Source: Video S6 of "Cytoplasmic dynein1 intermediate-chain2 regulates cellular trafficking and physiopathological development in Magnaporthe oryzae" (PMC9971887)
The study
The authors examine MoDync1I2, an intermediate chain of the motor protein cytoplasmic dynein 1, in the rice blast fungus, using gene deletion, overexpression, GFP tagging and infection assays.

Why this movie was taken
It is part of a set following the tagged protein in hyphae, conidia (asexual spores) and during formation of the appressorium, the infection structure. The fungus (wild-type Guy11 background) carries MoDync1I2-GFP; green reports where this protein is. This is the GFP channel alone, in a single panel; a companion video shows the merge. The paper does not label the individual bodies in view. The printed clock runs from 0.154 s to 5 min 58.765 s over 23 frames, on average about 16 s apart. Scale bar 10 µm. Whether each frame is one plane or a projection is not stated.

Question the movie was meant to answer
Where is MoDync1I2-GFP in the fungal cells at the appressorium-formation stage, and does its distribution change over time?

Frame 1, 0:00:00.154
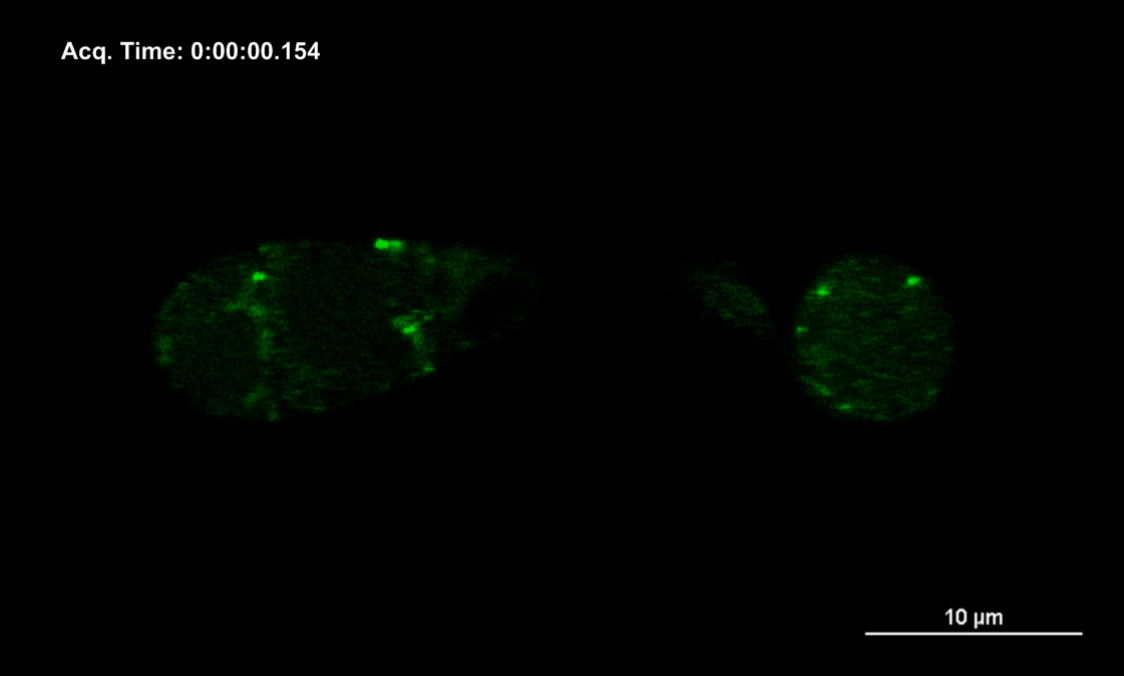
This is a germinated rice blast conidium and the young appressorium it is building: in the companion transmitted-light view, a conidium with two septa sends out a germ tube about 11 µm long that ends in the round cell. The appressorium later melanises, builds turgor and breaches the leaf. Nuclei, organelles and stored reserves must be redistributed as the conidium empties. Cytoplasmic dynein, which walks toward microtubule minus ends, is one likely carrier; its intermediate chain helps assemble the motor and, in other systems, couples it to dynactin and cargo. MoDync1I2-GFP therefore reports where this subunit sits, though not whether the motor is walking.

At the start, the protein is spread unevenly and concentrated at a few sites. In the roughly 18 µm conidium it forms two broken transverse bands plus bright cortical spots. One band follows the septum farther from the appressorium. The other lies about 2 µm short of the second septum, in granular cytoplasm between it and a large smooth compartment, probably a vacuole. Septa carry microtubule-organizing centres in some other fungi, which could explain dynein there, but no microtubule marker tests this. The appressorium, about 7 µm across, has a diffuse pool with puncta near its edge. Only the last 3 µm or so of germ tube gives signal, the rest being out of focus. The conidium still holds tagged protein, so it has not emptied. The time series will test whether these foci stay anchored or move.

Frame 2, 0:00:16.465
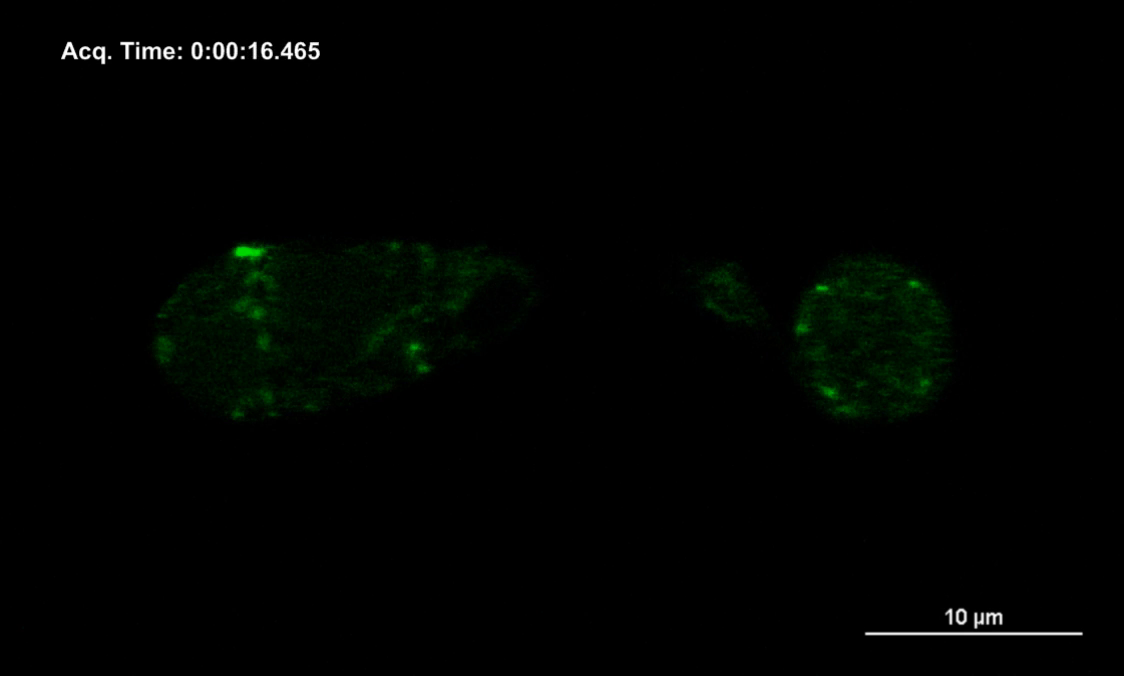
MoDync1I2 is exchanging or moving at its bright foci within 16 s, while the sites that hold it largely persist. In the conidium, the brightest cortical focus, between the two septa, has faded to a trace, and a similarly bright one now sits at the cortex where the septum farther from the appressorium meets the wall. Travel between them would need about 0.4 µm/s, within reach of fungal dynein. However, the punctum that was about 1.3 µm away on that septum has lost more than half its brightness, so a short shift, local assembly or entry into the focal plane are equally possible.

That septal band stays in place as a row of puncta. Near the other septum, the cluster has given way to two puncta and a faint oblique streak. Its lower part runs along the edge of the large smooth compartment seen in transmitted light, so it may outline an organelle as readily as follow a microtubule. The appressorium keeps most of its peripheral puncta in place, with altered brightness, which suggests more stable cortical sites there. Neither cell shows net gain or emptying.

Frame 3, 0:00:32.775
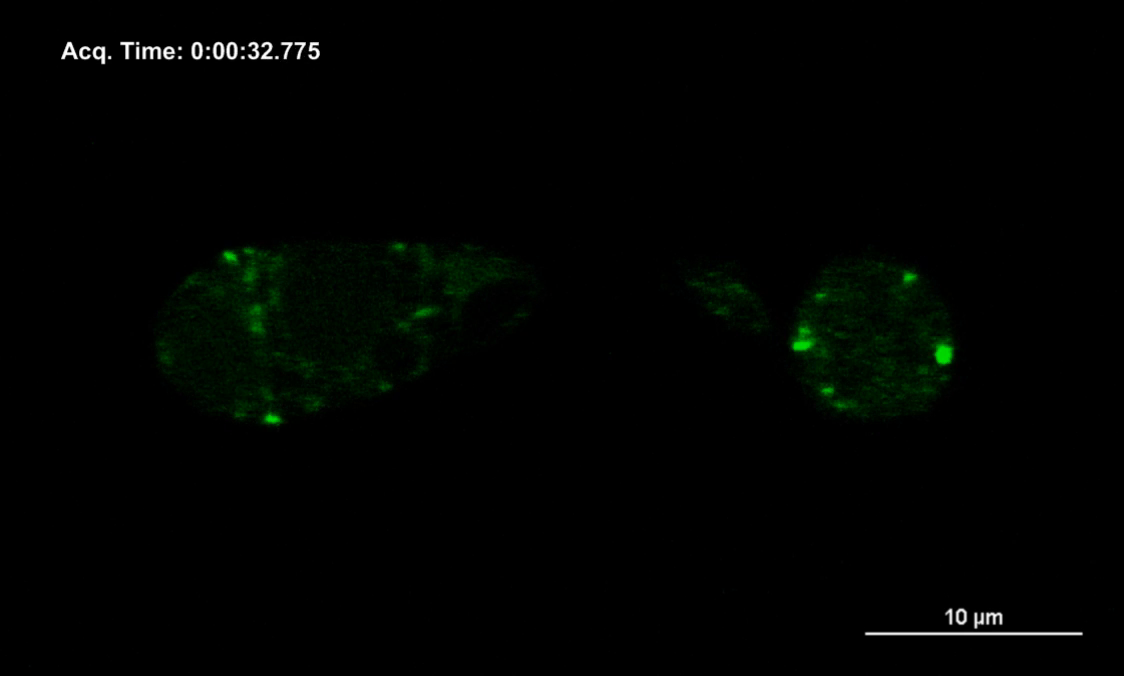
MoDync1I2 is now concentrating at the cortex of the presumed appressorium. Within 16 s, two intense foci have appeared on opposite sides, one facing the probable germ tube and the other on the far side. The first lies just beside a punctum that persists; the second is about 1.6 µm from a weaker spot that has faded. Several neighbours stay nearly in place, so my earlier suggestion that this cell's cortex is more stable holds only for some sites.

In the conidium, the bright focus at the far septum's edge has dwindled, and another has appeared where that septum meets the opposite wall, while the row of puncta between them endures. Near the other septum, the paired puncta and streak have rearranged.

In other fungi, dynein gathers at microtubule plus ends near the cortex before carrying endosomes inward. Similar loading and release could explain such short-lived foci, as could drift through focus. The diffuse pools show no clear transfer between cells.

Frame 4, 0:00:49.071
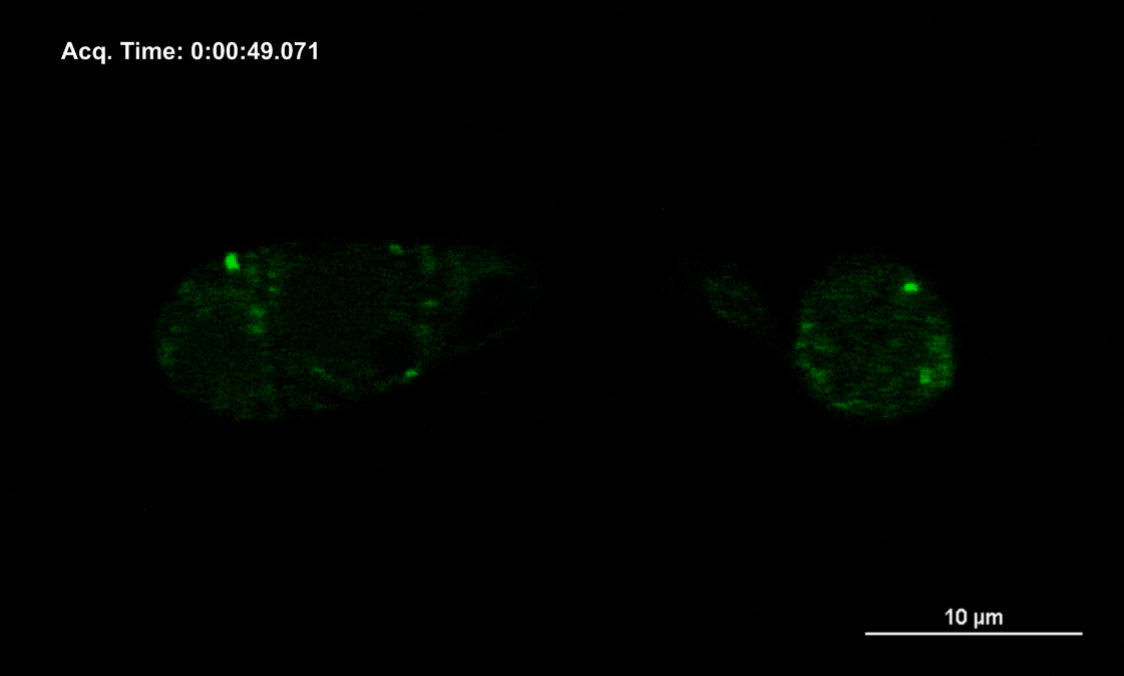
The appressorium's cortical accumulations of MoDync1I2 were short-lived: within 16 s both intense foci have broken down. On the far side, a patchy crescent of weaker spots now spans about 2 µm of cortex and just beneath it. On the germ-tube side, only small, dim patches remain. This fits a cluster of motor or motor-bearing cargo dispersing locally, though departure from the focal plane could remove a focus too. The third cortical focus stays within about 0.4 µm of its place and brightens, so loss is not uniform across the cell, which argues against bleaching or whole-cell defocus.

In the conidium, the focus beside the far septum, which had dwindled, is intense again at nearly the same place, while the one at the opposite wall is gone. That favours a persistent cortical site that repeatedly gains and loses protein, although transport across the cell cannot be excluded. The septal puncta between them persist. The probable germ tube is dimmer, with no traceable transfer into the appressorium.

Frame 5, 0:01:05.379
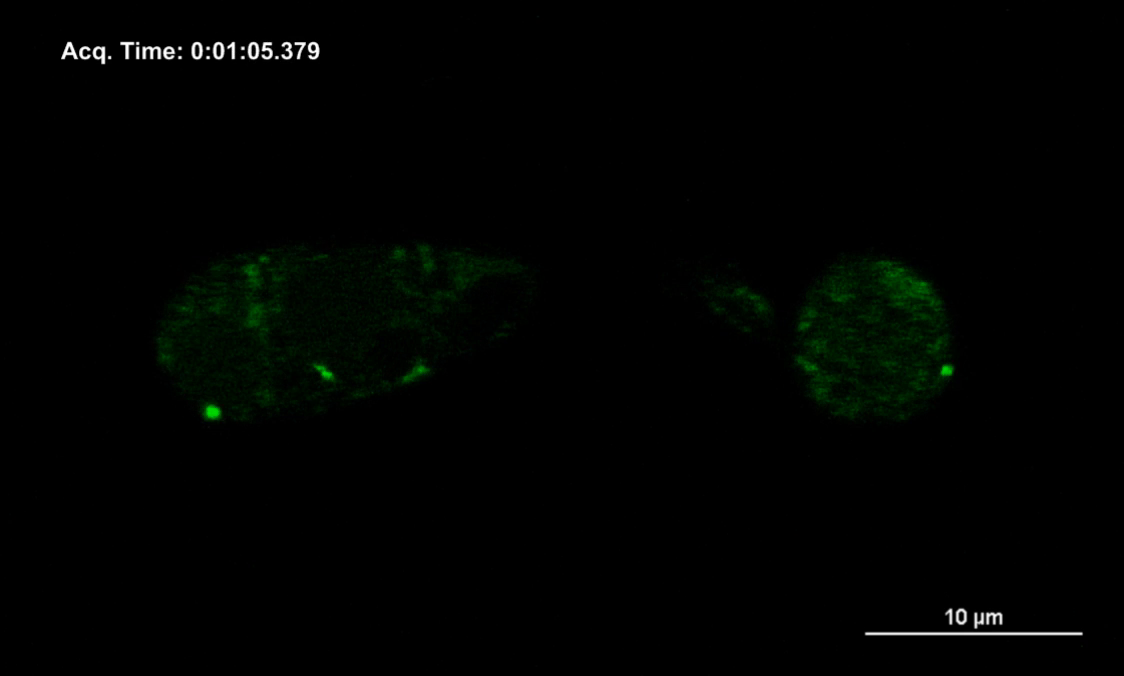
The brightest concentration of MoDync1I2 in the conidium has switched sides again: the focus beside the far septum is gone, and a compact one sits at the opposite wall of the end cell, about 7 µm away. With the earlier back-and-forth, this weakens my reading of one persistent cortical site that refills. One motor-bearing body shuttling across the end cell at an average of at least 0.4 µm/s fits equally well, as do separate foci forming or crossing the focal plane in turn.

In the middle cell, a bright rod about 1 µm long has formed on a faint line that was about 2 µm long 16 s earlier. This line is separate from the earlier oblique streak near the other septum. The cortical spot nearer that septum has lengthened along the wall. Both could reflect protein gathering along microtubules or an elongated organelle. The far septal band persists.

In the appressorium, the previously steady third focus has given way to diffuse signal, while the far-side crescent has faded around one compact cortical spot. The germ tube is brighter again, so its earlier dimming was not lasting depletion.

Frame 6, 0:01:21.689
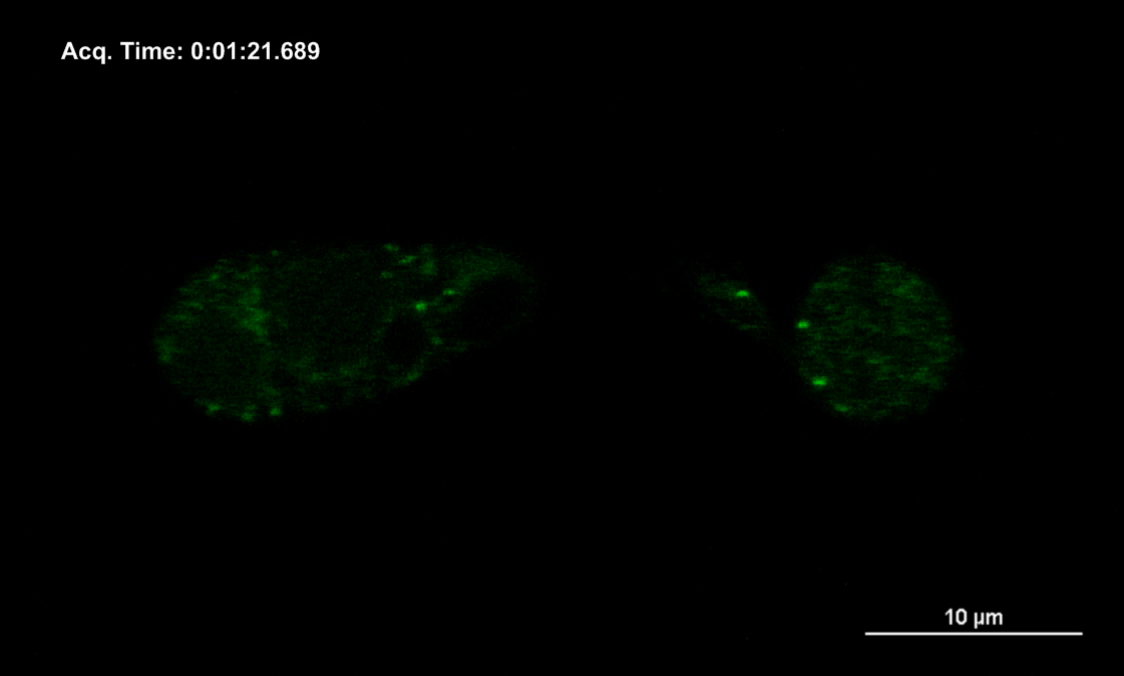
MoDync1I2 has dispersed from its strongest foci in the conidium into smaller ones. In the end cell, the intense cortical focus has given way to three weak puncta strung along about 3 µm of the same wall, much as the appressorium's far-side focus broke into a crescent earlier. With no intense focus left in that cell, the idea of one body shuttling across it is weaker, unless it has left focus. In the middle cell, the rod is gone and the elongated cortical spot has dimmed. Puncta have appeared near the other septum, some bordering a rounded, signal-poor region about 2 µm wide, probably a vacuole or lipid body. The far septal band persists but looks more diffuse.

In the appressorium, the far-side spot has vanished, and foci now mark the germ-tube-facing cortex. A punctum has also appeared in the probable germ tube, about 3 µm from the nearest. This arrangement could reflect traffic through the neck, but no punctum is seen crossing and direction is unknown.

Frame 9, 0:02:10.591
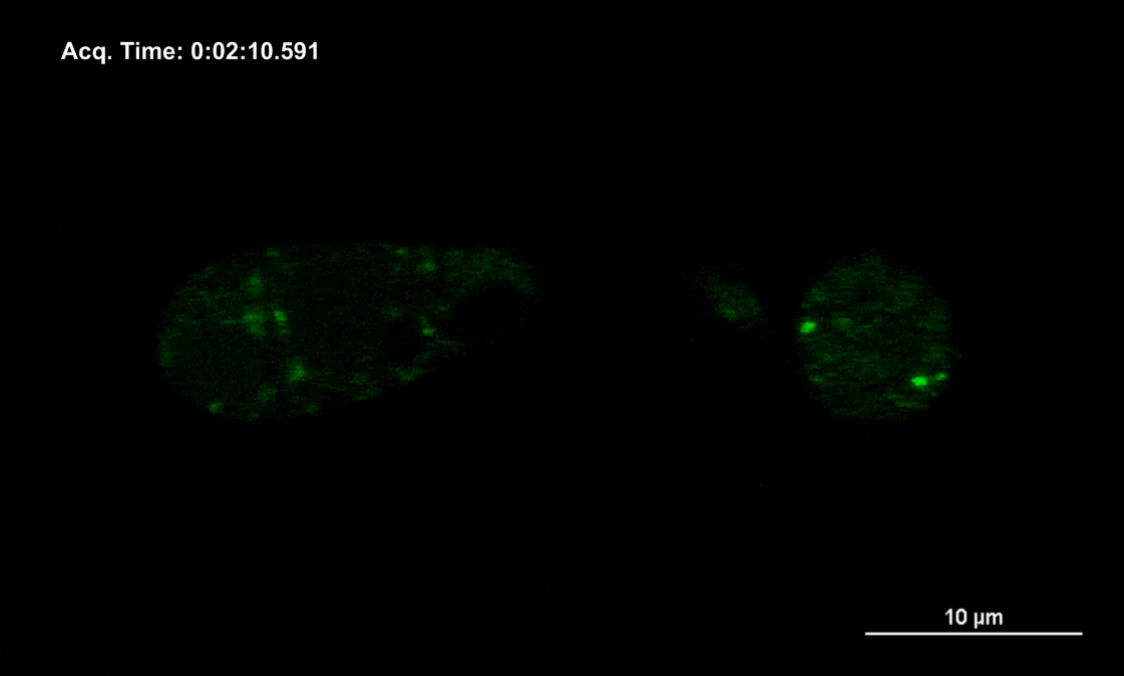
MoDync1I2 now holds at two sites on the appressorium cortex longer than its earlier foci did. The germ-tube-facing site dims and recovers within about 0.8 µm of its place over 49 s, while a far-side site persists for at least 33 s, ending as a bright focus and a weaker one about 1 µm apart. So not all strong accumulations here are short-lived; cortical retention with exchange fits, though focus drift could alter brightness. The germ-tube punctum is lost without visible transfer, so traffic through the neck gains no support.

In the conidium, paired foci beside the rounded signal-poor region intensified, then fell to one weak punctum. In the middle cell, the place where the rod had stood refilled at 1:38, within 0.3 µm, and emptied again by 1:54; a weaker focus now lies about 1.1 µm away. A site that empties and refills fits recurrent loading better than a single passing body. At the far septum, protein resolves into patches about 1.3 µm apart with a darker gap between, where transmitted light shows the crosswall. Dynein may therefore sit on both of its faces, as would fit septal microtubule-organizing centres, but microtubules are not labelled.

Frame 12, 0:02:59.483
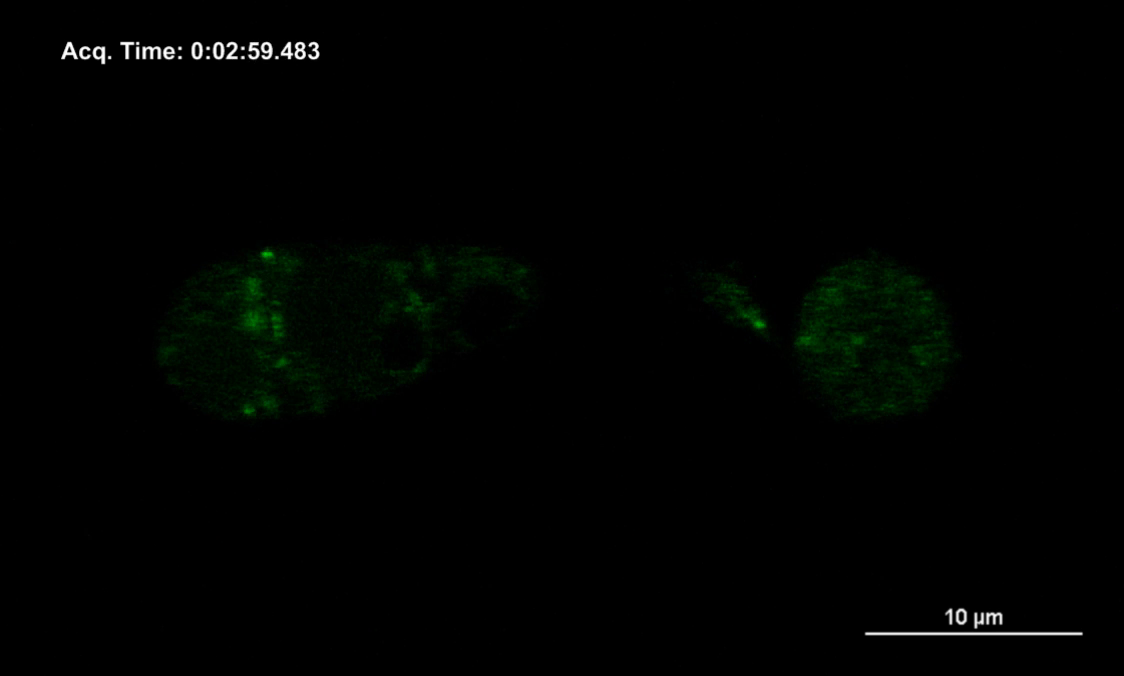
MoDync1I2 now separates into a durable septal population and cortical foci that turn over. At the far septum, two rows of puncta about 1 µm apart stay in register while individual puncta change brightness. By the end, patches span most of the conidium's width, with a brighter spot where they meet each wall. This strengthens the idea of dynein on both faces of a crosswall, perhaps held by septal microtubule-organizing centres.

In contrast, an intense focus flared at the middle-cell cortex near this septum and vanished within the next 16 s, consistent with rapid clustering and dispersal or passage through focus. The appressorium's far-side focus was lost first; its germ-tube-facing focus shifted about 0.5 µm, then faded to a weak patch, so the retention I inferred was temporary. Its diffuse pool remains, arguing against wholesale protein loss.

A punctum now sits in the probable germ tube, about 2 µm from the appressorium, but no crossing is seen. Signal curves around the persistent signal-poor body, supporting an organelle that excludes the protein.

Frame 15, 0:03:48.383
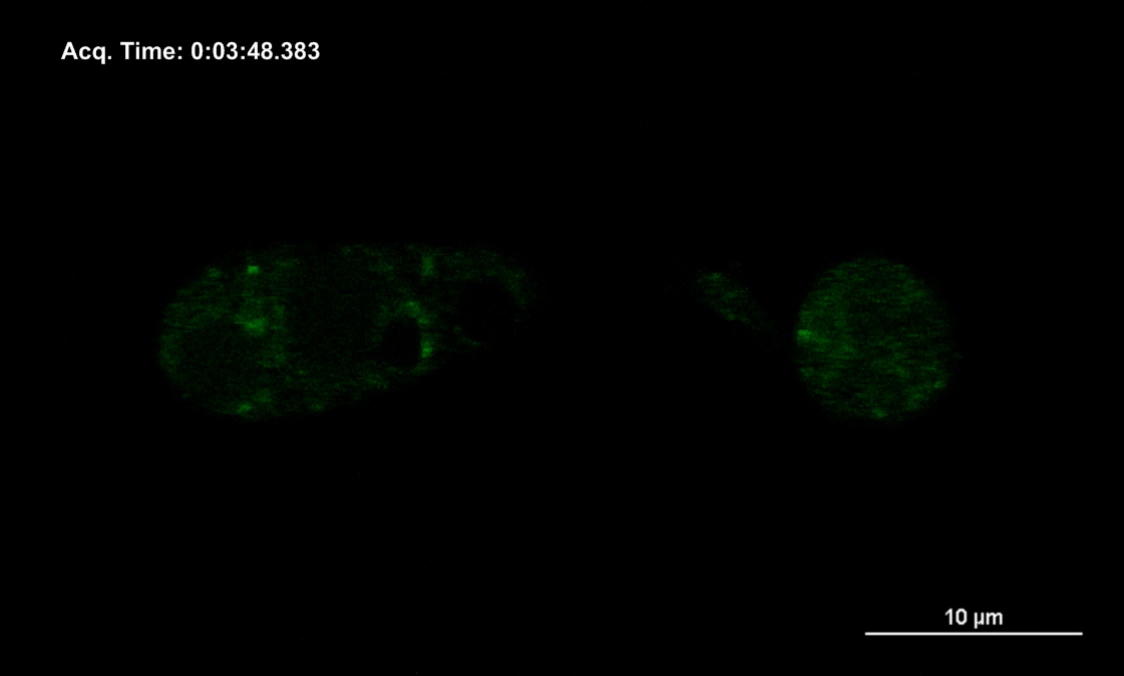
The two presumed faces of the far septum now behave differently, which suggests each cell holds MoDync1I2 there independently. On the end-cell face, a broad central patch keeps its place for the full 49 s. On the middle-cell face, the puncta change brightness and spacing, then blur into a weak band. Stable anchoring on one side and faster exchange on the other would fit, though a slight focus shift could also blur the puncta.

The appressorium's germ-tube-facing site refilled, flaring to an intense focus before dimming almost in place, so I was wrong to treat its fading as the end of retention: this looks like a recurrent loading site. The germ-tube punctum disappeared before the flare, which is compatible with delivery through the neck, but no crossing is visible and local recruitment explains it equally well.

Puncta repeatedly form along the septum-facing edge of the signal-poor body, perhaps on its surface or in cytoplasm confined beside it. Neither cell empties.

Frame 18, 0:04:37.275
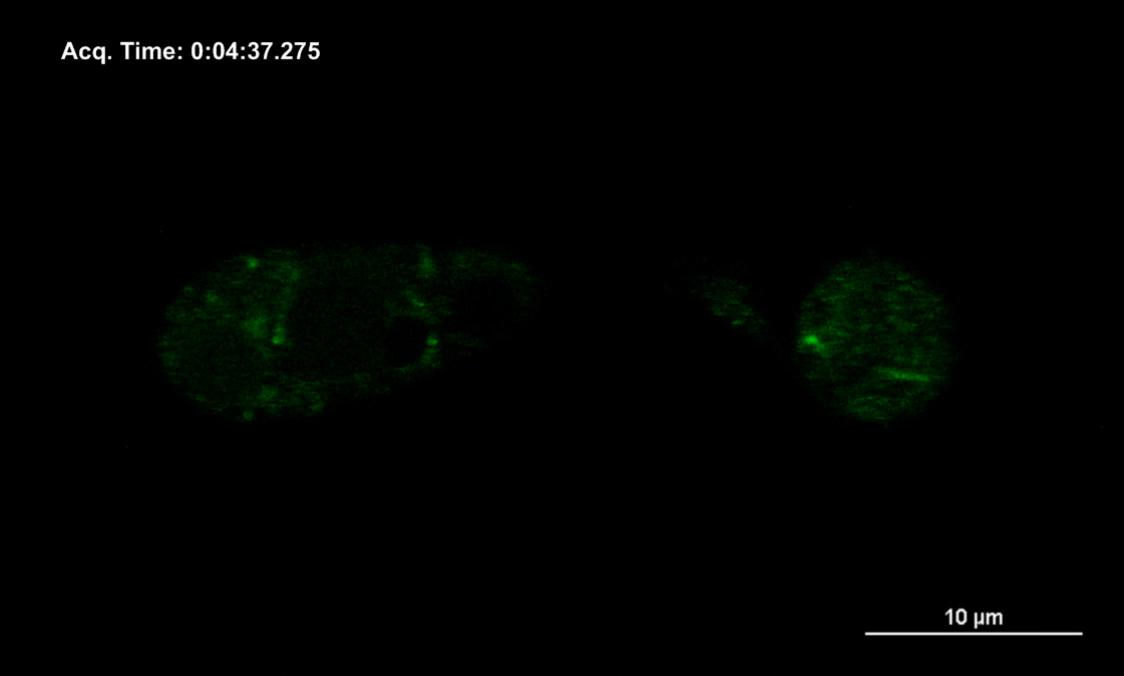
MoDync1I2 appears to line the edge of a large internal compartment in the conidium's middle cell. At 4:21 puncta arch around a signal-poor region about 6 µm wide from the far septum to the other septum. Transmitted light shows a smooth compartment there, pressed close to the far septum, so it is probably a vacuole. The arch then breaks up, but the septum-side edge stays. The crosswall does run between the two septal rows, but the middle-cell row need not be bound to it: it may mark this compartment's surface, or cytoplasm squeezed between compartment and wall. The end-cell patch keeps its place.

In the appressorium, a punctum appears on the far side, about 2.5 µm inside the cell edge, and in the same place signal lengthens over 33 s into a streak about 2 µm long. Motor spreading along a microtubule or an elongated organelle would fit, though a body moving during the scan could also draw a line. The germ-tube-facing site intensifies, supporting recurrent loading. A germ-tube punctum about 3 µm away comes and goes, but the site was already brightening beside it, so delivery remains unproven.

